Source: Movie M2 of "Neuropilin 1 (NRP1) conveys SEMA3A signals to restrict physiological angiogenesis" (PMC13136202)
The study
The authors ask what the receptor neuropilin 1 (Nrp1) and the secreted guidance cue Sema3a do in blood vessel patterning. They use zebrafish embryos with both Nrp1 genes (nrp1a and nrp1b) knocked down by morpholinos or carrying nonsense mutations, and cultured human endothelial cells.

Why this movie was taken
It is one of two movies (M1 and M2) cited together for the early growth of the intersomitic vessels (ISVs) in the trunk, a process that takes place between about 22 and 48 h post fertilisation. It shows a single living embryo in one greyscale panel, most likely a kdrl-driven fluorescent reporter marking endothelial cells. The embryo is most likely deficient in both Nrp1a and Nrp1b; the caption does not say this, nor whether it is a morphant or a double mutant. The text refers to about 26 h post fertilisation, but no clock, frame interval or scale bar is visible in the frames supplied.

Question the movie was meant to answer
How do the trunk ISVs grow, and what paths do they take, when Nrp1 is missing?

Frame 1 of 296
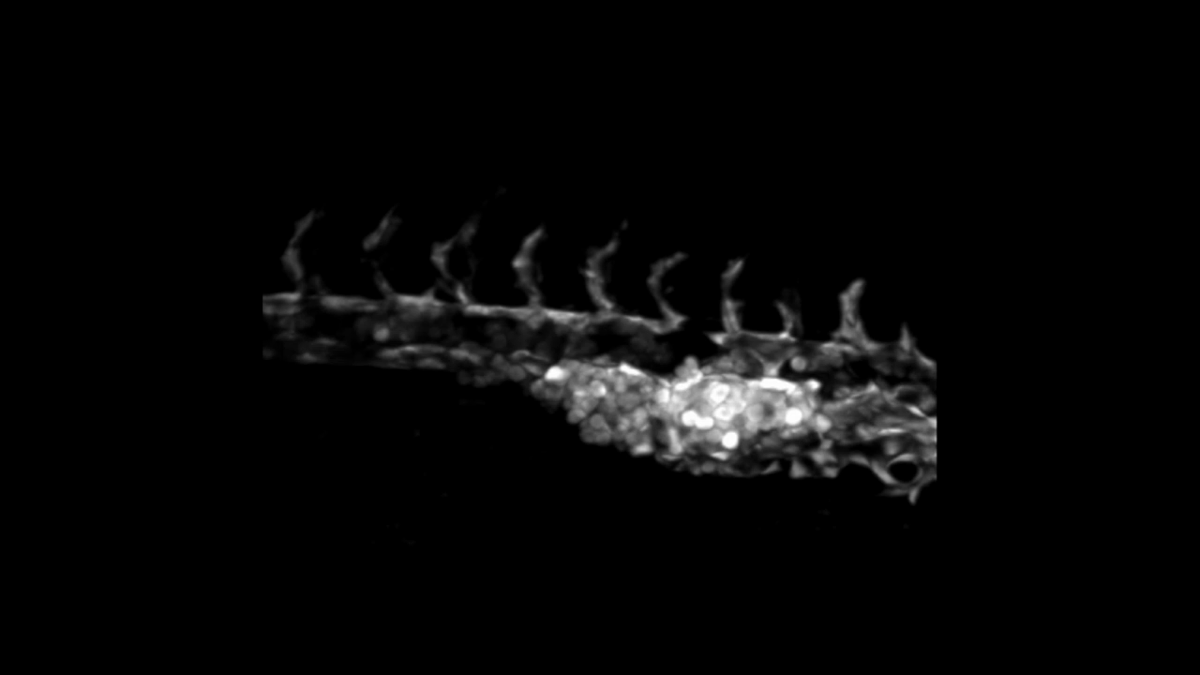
Intersomitic vessels are sprouting dorsally from the aorta in this embryo's trunk and tail. The contrast probably comes from a kdrl reporter marking endothelial cells. The dorsal aorta forms the upper axial tube, with venous endothelium below it, but its roof is not continuous: just behind the sixth visible sprout the endothelial signal stops, and the tail aorta begins again at a pointed end. The ventral mass of rounded cells is probably the blood island behind the yolk extension, where blood precursors may retain reporter inherited from shared progenitors.

In normal embryos, Vegfa acting through Vegfr2 draws tip cells out of the aorta, while Notch holds their neighbours back as stalk cells. Somite-derived semaphorins, acting through PlexinD1, limit where sprouts arise and shape their paths until they join as the dorsal longitudinal anastomotic vessel (PMC6499541). Nrp1 can serve as co-receptor for both Vegfa and Sema3a, so losing it could slow growth, loosen guidance, or both.

Here each sprout still has a free tip, and no longitudinal vessel links them. Trunk sprouts are long and bent, as expected along chevron-shaped boundaries, and the tailmost is a short spike, but one tail sprout is shorter than the one behind it, so maturation is not strictly head to tail. Spacing is roughly segmental, so initiation has occurred. Some bases look forked, but sprouts arise in left-right pairs, so overlap could explain this. A single frame cannot show delay or misrouting.

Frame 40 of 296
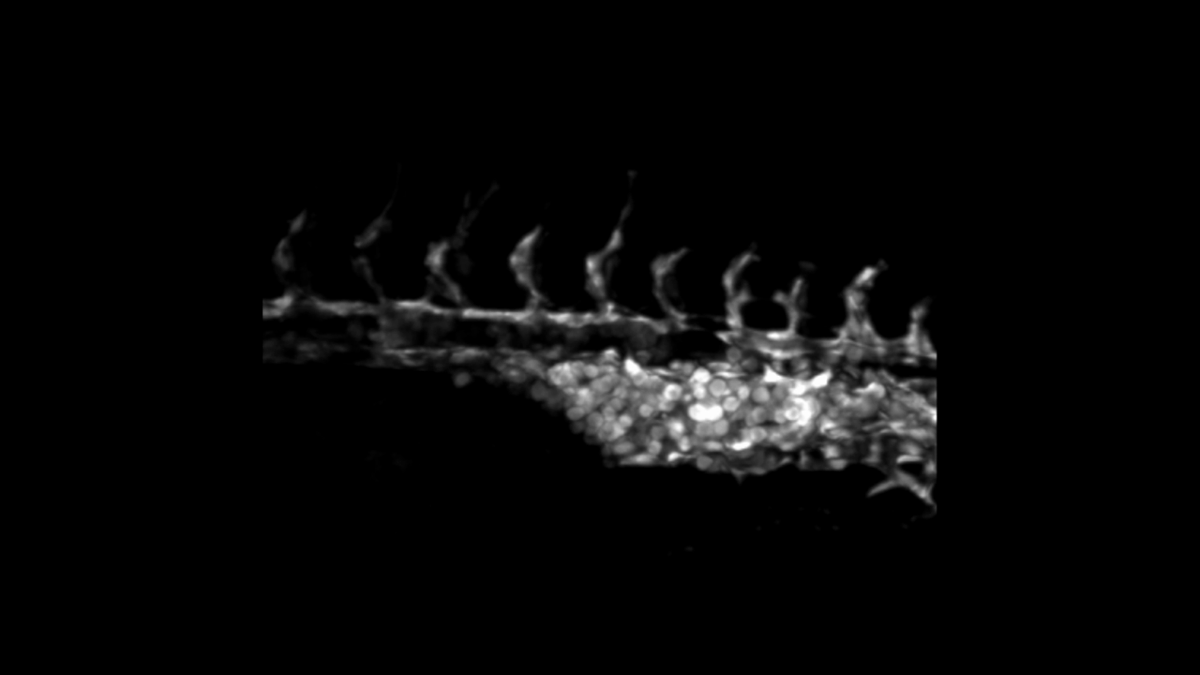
The intersomitic sprouts are still growing, but unevenly. One mid-trunk tip cell sends a thin process far dorsally, and a sprout further forward extends a fainter one, while sprouts beside them barely lengthen. Such processes are probably filopodia or slender leading edges exploring ahead of the cell body, so reach need not mean that the stalk has advanced. The tailmost sprouts lengthen modestly as they catch up. No longitudinal vessel has formed.

Two neighbouring tail sprouts lengthen side protrusions toward each other across a segment, with at most a faint, intermittent thread between them. Weakened semaphorin repulsion could permit this, but normal tip cells also probe sideways; persistence will be telling.

At the break in the aortic roof, fine endothelial strands now cross from the sixth sprout's base to the tail aorta, so cells are probably beginning to join two separate stretches of artery.

Below, the venous plexus remodels: a round opening at its ventral edge narrows to a slit and a pointed process extends. In other embryos, Bmp drives ventral sprouting here. Blood-island cells look rounder and more separate, perhaps loosening before entering circulation, though none is clearly seen leaving.

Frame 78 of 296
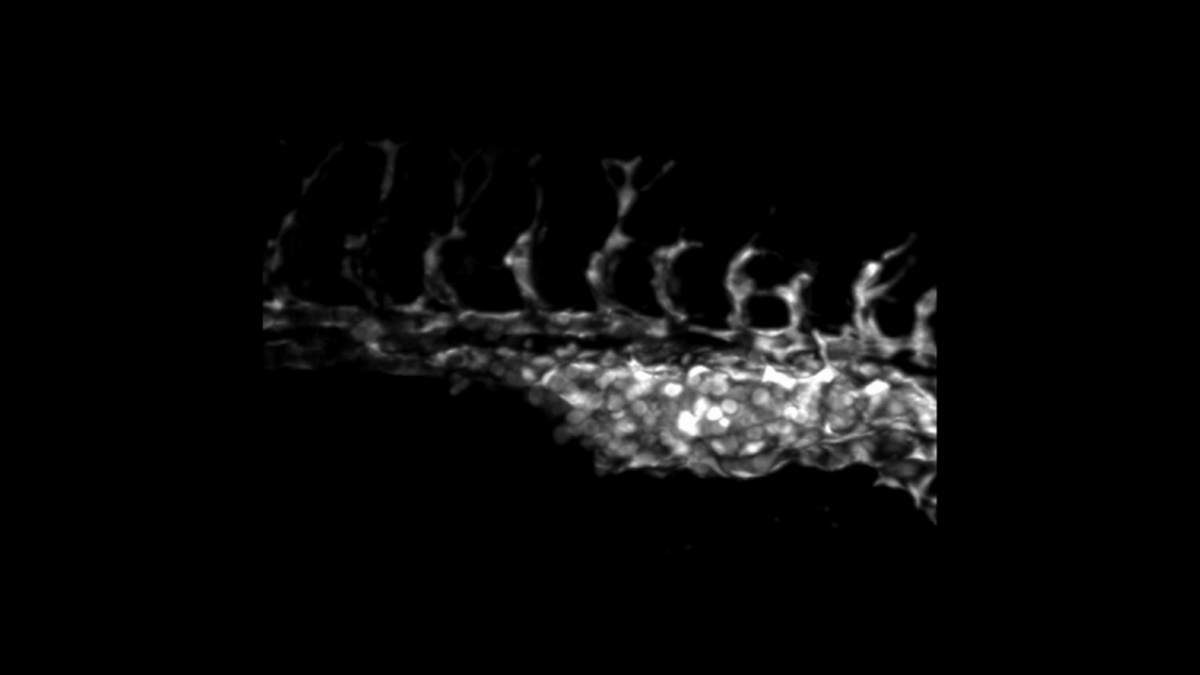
The leading tip cells have reached the dorsal trunk and are branching there, while sprouts nearer the tail lag. The mid-trunk process seen earlier was a true leading edge: endothelial cytoplasm has thickened along it, and its tip now forks, although its fainter prong may belong to the partner vessel on the embryo's other side. A sprout further forward ends in a T, the shape from which neighbouring vessels normally join into the longitudinal vessel, and its trunk neighbours reach the same level faintly, but no continuous link is visible. Several tailward sprouts hang at about mid-height with tips bent tailward; normal sprouts can pause near the horizontal myoseptum, so only a lasting stall would suggest weak Vegfa response.

The facing side protrusions have persisted, and a faint bridge now spans the gap. The next sprout tailward shows a second arm, either its own branch or its opposite-side partner. The bridge fits loosened semaphorin confinement, though it could still be pruned.

Below, a bright cell on the venous roof steadily extends a process upward until its tip passes the aortic roof, perhaps an endothelial connection or an early venous sprout. The break in the aortic roof is now spanned by a solid strand. Venous cells along the ventral edge stretch into longer, smoother walls around opening spaces, suggesting lumen formation.

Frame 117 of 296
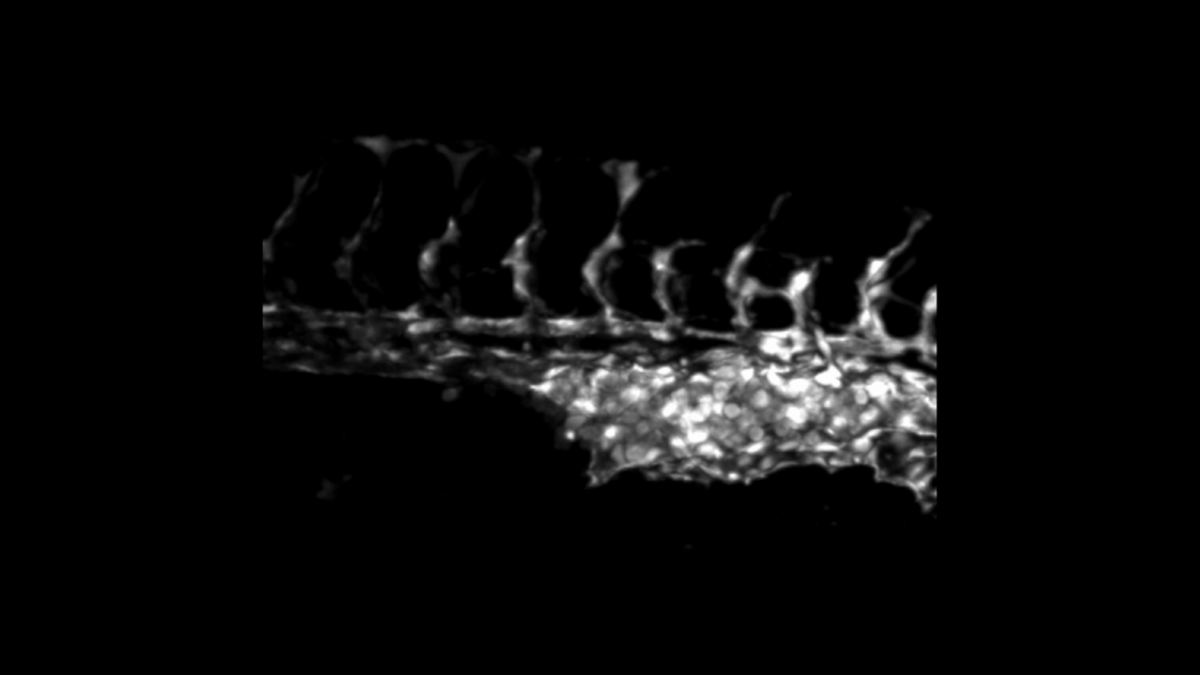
The leading sprouts are starting to assemble the longitudinal vessel, from the head end tailward. The forwardmost T-shaped tip cell has spread along the dorsal roof and appears to meet its forked neighbour, and the next sprout has widened at the same level. In mid-trunk, the forked tip has filled into a broad cell body at the roof above a thinned stalk, so the cell has followed its leading edge dorsally.

Mid-height stalling is not uniform: one tail sprout has resumed climbing with a slender process, and a sprout nearer the tail end has pushed a broadened tip well above its stalk, while the sprout forward of both still hangs with its tip bent tailward. That argues against a general loss of Vegfa response.

The facing side protrusions have become a solid cross-bridge, thickening rather than retracting, and a faint, broken thread now runs above it between the same two sprouts. A connection this far below the roof is a stronger sign of lost confinement, perhaps through weakened Sema3a–Nrp1 signalling, though its lumen and fate are unknown.

Ventrally, venous endothelium sends out more pointed processes, and the process rising from the venous roof holds beside the base of the bridged pair, while blood-island cells jostle but remain packed.

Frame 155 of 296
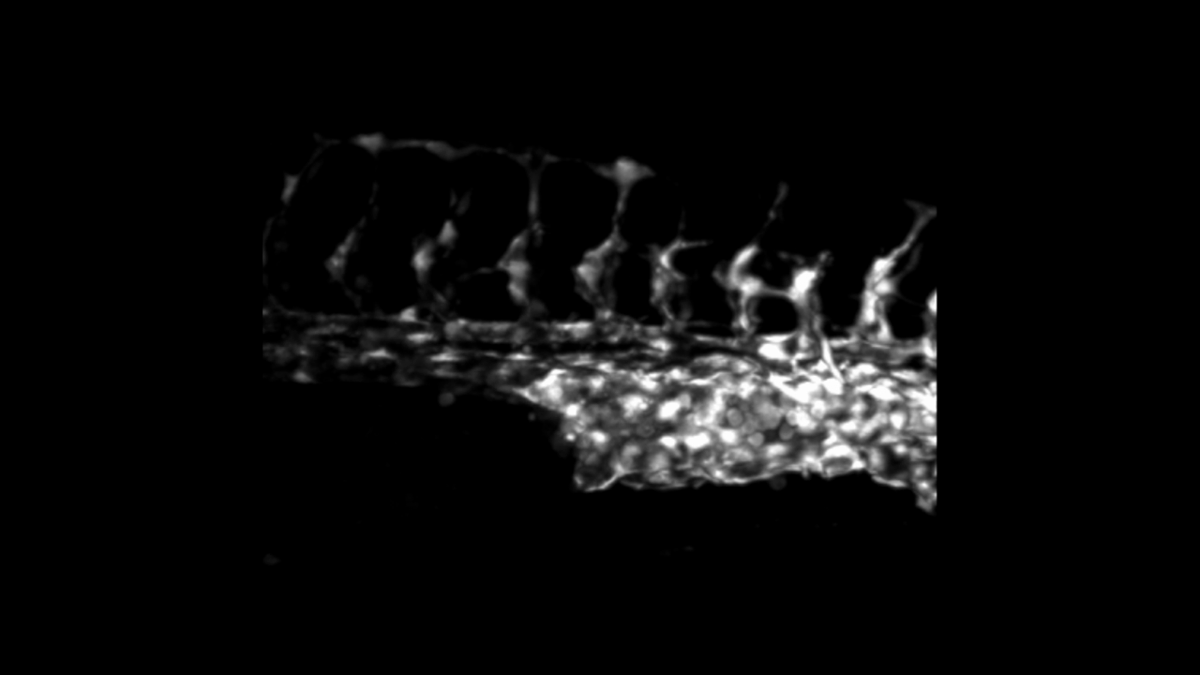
The dorsal longitudinal vessel is linking up tailward: tip cells along the roof have flattened and joined over about three trunk segments, and a thin thread carries the link on to the broad mid-trunk cell. Nrp1 loss, if present here, therefore does not prevent tip cells from reaching the roof and recognising each other. In a companion movie from the same study, probably a control, the roof vessel has by the same frame formed along nearly the whole trunk and tail, so the missing tailward part here is unlikely to be normal lag.

Further back, progress stays uneven. The sprout that hung at mid-height keeps its tailward arm but now sends a faint process dorsally, so its stall was at least partly a pause; the climbing sprout behind it barely advances. The cross-bridge thins briefly, then recovers. A trunk sprout extends a thin side process toward its forward neighbour, another possible sign of weak semaphorin confinement, though it may be transient.

The strand from the venous roof remains smooth and now follows the flank of the bridged sprout above the aorta, which suits a venous sprout. Dark spaces open among the blood-island cells, while cells crowd into the ventral space near the tail, narrowing it. The axial vessels become mottled, perhaps as blood cells gather in them, though no flow is resolved.

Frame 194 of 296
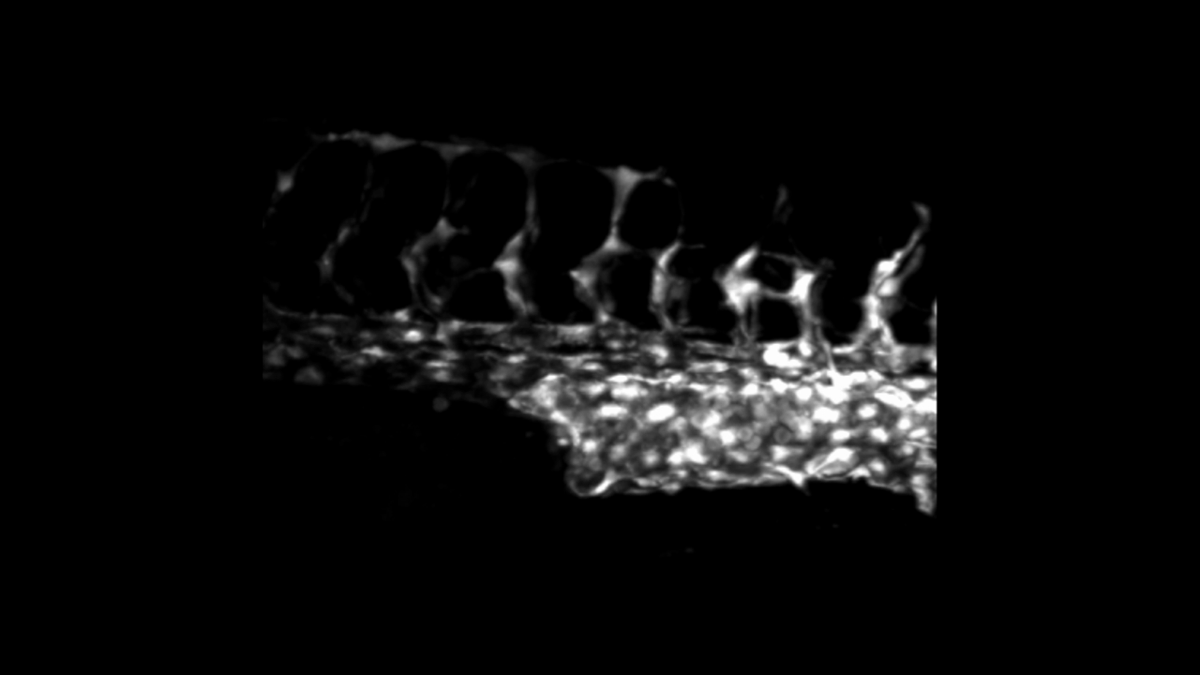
The dorsal longitudinal vessel is consolidating at the trunk end, while the tail sprouts strengthen sideways links more than dorsal ones. Roof cells have flattened into a more continuous strand, and the next trunk sprout now joins it by a clear stalk. Its forward neighbour, by contrast, loses its root: the stalk has narrowed and parted from the aortic roof, leaving a blunt lower end and a few fragments. In other embryos, some intersomitic vessels detach from the aorta as they convert to veins, even without a venous sprout (PMC6737902), so this need not be a defect, but no venous replacement is visible here.

The broad mid-trunk cell has drawn down into a triangular junction, and its tailward arm appears to meet the faint process from the sprout that had paused, so that pause probably ended in connection. Behind it, the climbing sprout's dorsal process has dimmed and broken up, suggesting retraction or thinning. The thread above the cross-bridge has firmed into a second, thinner bridge, almost closing a ring. Another mid-height strand now links the mid-trunk sprout to its tailward neighbour, and the earlier forward side process persists. Repeated ectopic links favour a guidance defect over chance probing, perhaps weakened Sema3a–Nrp1 repulsion.

Ventrally, venous endothelium extends a sharper process while the venous strand narrows but holds.

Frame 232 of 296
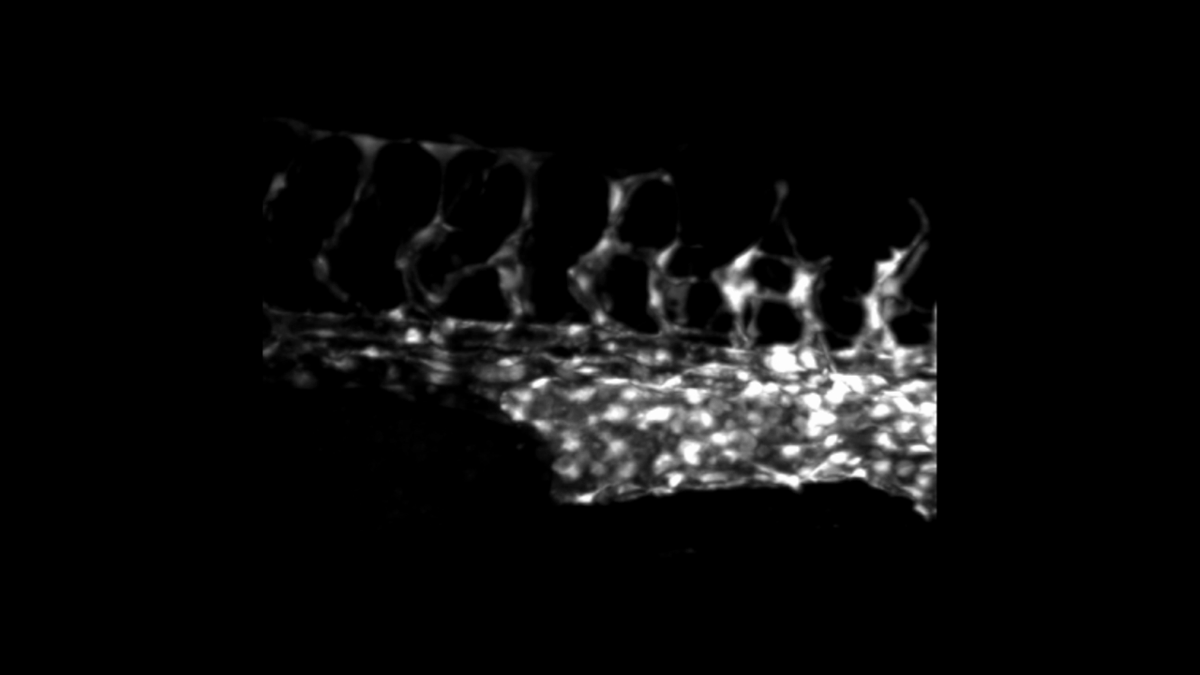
The endothelium is now remodelling its links unevenly: a low connection strengthens while the roof vessel thins. One trunk sprout's forward side process has thickened into a solid strand running down to the base of its neighbour, so it was not transient probing. This low route again suits poor semaphorin confinement, though overlap with the embryo's other side remains possible.

At the roof, endothelial cells draw back into triangular junctions above each trunk stalk, so the broad strands between them narrow to threads. The mid-trunk cell has shifted its bulk down the stalk while its tailward arch holds, and the faint strand joining it forward is no longer visible. That junction was probably weak and has broken or thinned, leaving a gap.

Further tailward, the dorsal process that had broken up regains a knobbed tip, held by two fine legs, one from each sprout of the cross-bridged pair. The once-paused sprout pushes a process tailward at mid-height, close to the forward member of that pair. The lower cross-bridge holds.

The venous strand beside the pair thins further. A round bright cell in the trunk aorta stays in one place through this interval, and bright cells in the tail aorta only round up, so blood is not yet flowing steadily. Blood-island cells shuffle among wider gaps without clear mass departure.

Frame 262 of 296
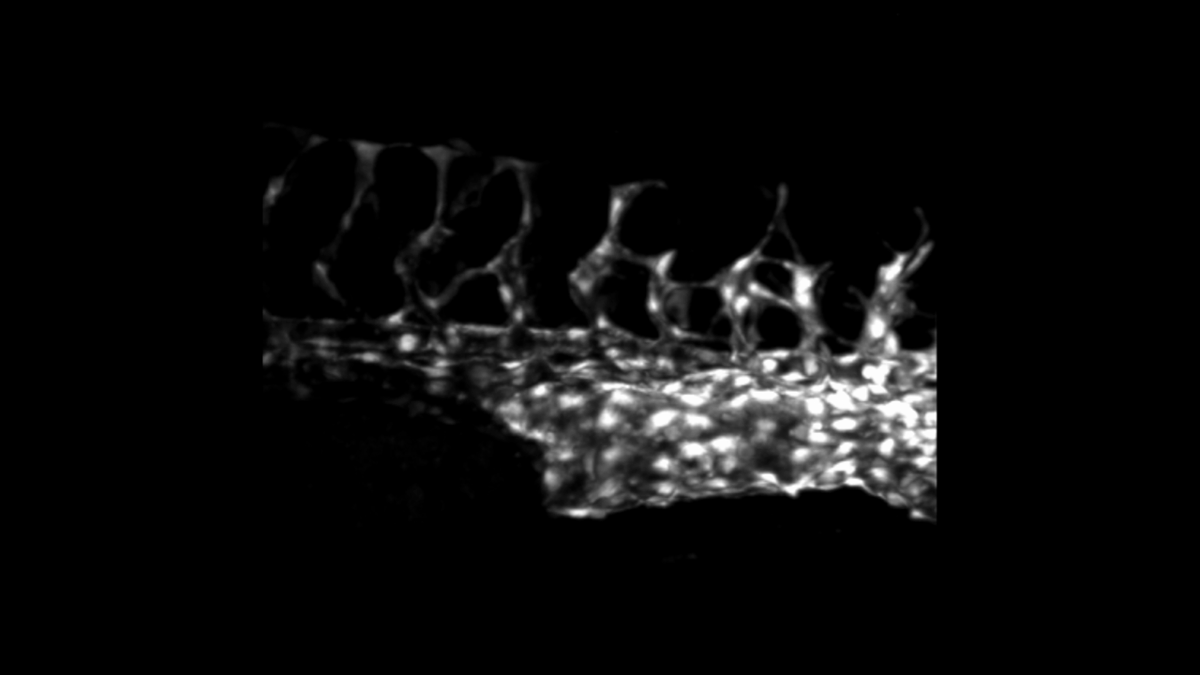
The tail sprouts are building a mid-height substitute for a roof vessel. The once-paused sprout's tailward side process and a process from the cross-bridged pair now join in a thin strand, so four neighbouring sprouts appear linked in series well below the roof. The pair's lower bridge has become a firmer diagonal strand as the forward sprout's bright mass breaks up, probably because cells are moving along it. More links made across segments fit weak semaphorin confinement, though their lumens are unresolved.

At the roof, the mid-trunk arch keeps its tailward arm, but the faint process rising to it is gone and the once-paused sprout ends in a short spur. The connection I inferred was probably transient. The knobbed dorsal process keeps its two legs, which have strengthened.

Beneath them, the bright cell cluster in the tail aorta moves about one segment tailward within two successive time points, then stays near its new place, leaving a rounded cell almost still in a darker lumen. The direction fits arterial flow, but one jump followed by rest suggests a brief push or a cluster working loose rather than established circulation. The venous strand has shrunk to a faint remnant.

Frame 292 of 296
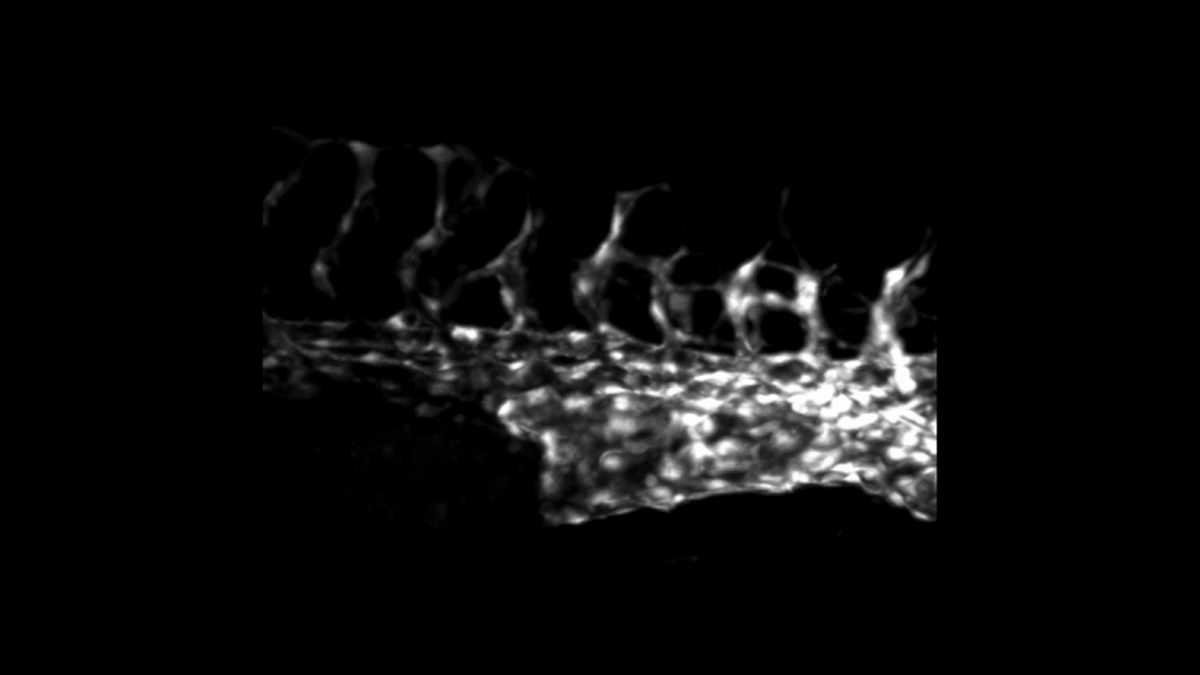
The tail sprouts are turning their cross-links into a ladder while dorsal links weaken. The diagonal lower bridge swings level and thickens into a firm rung between the paired sprouts, probably as endothelial cells move into it and tension straightens it. The upper bridge and the fainter strand joining this pair to the once-paused sprout both persist. Meanwhile the knobbed dorsal process thins to a faint thread, so its earlier strengthening did not last.

In the trunk, the sprout that sends the low strand forward thins to a thread just below the roof, and its roof junction shifts forward and comes apart, while the low strand itself holds. The roof thread between the two sprouts forward of it is now broken. Stable low links beside unstable roof links fit disturbed guidance, though thinning beyond detection or a focus shift could mimic loss.

The axial vessels change abruptly. The round cell that had stayed in the trunk aorta leaves, a bright cell appears further tailward, and round cells in the tail aorta vanish, appear and vanish again between successive time points. Cells that sat still are now being exchanged, so blood has probably begun to move, perhaps intermittently, although no cell can be followed in transit. Blood-island cells also rearrange faster and lose their crisp packing.

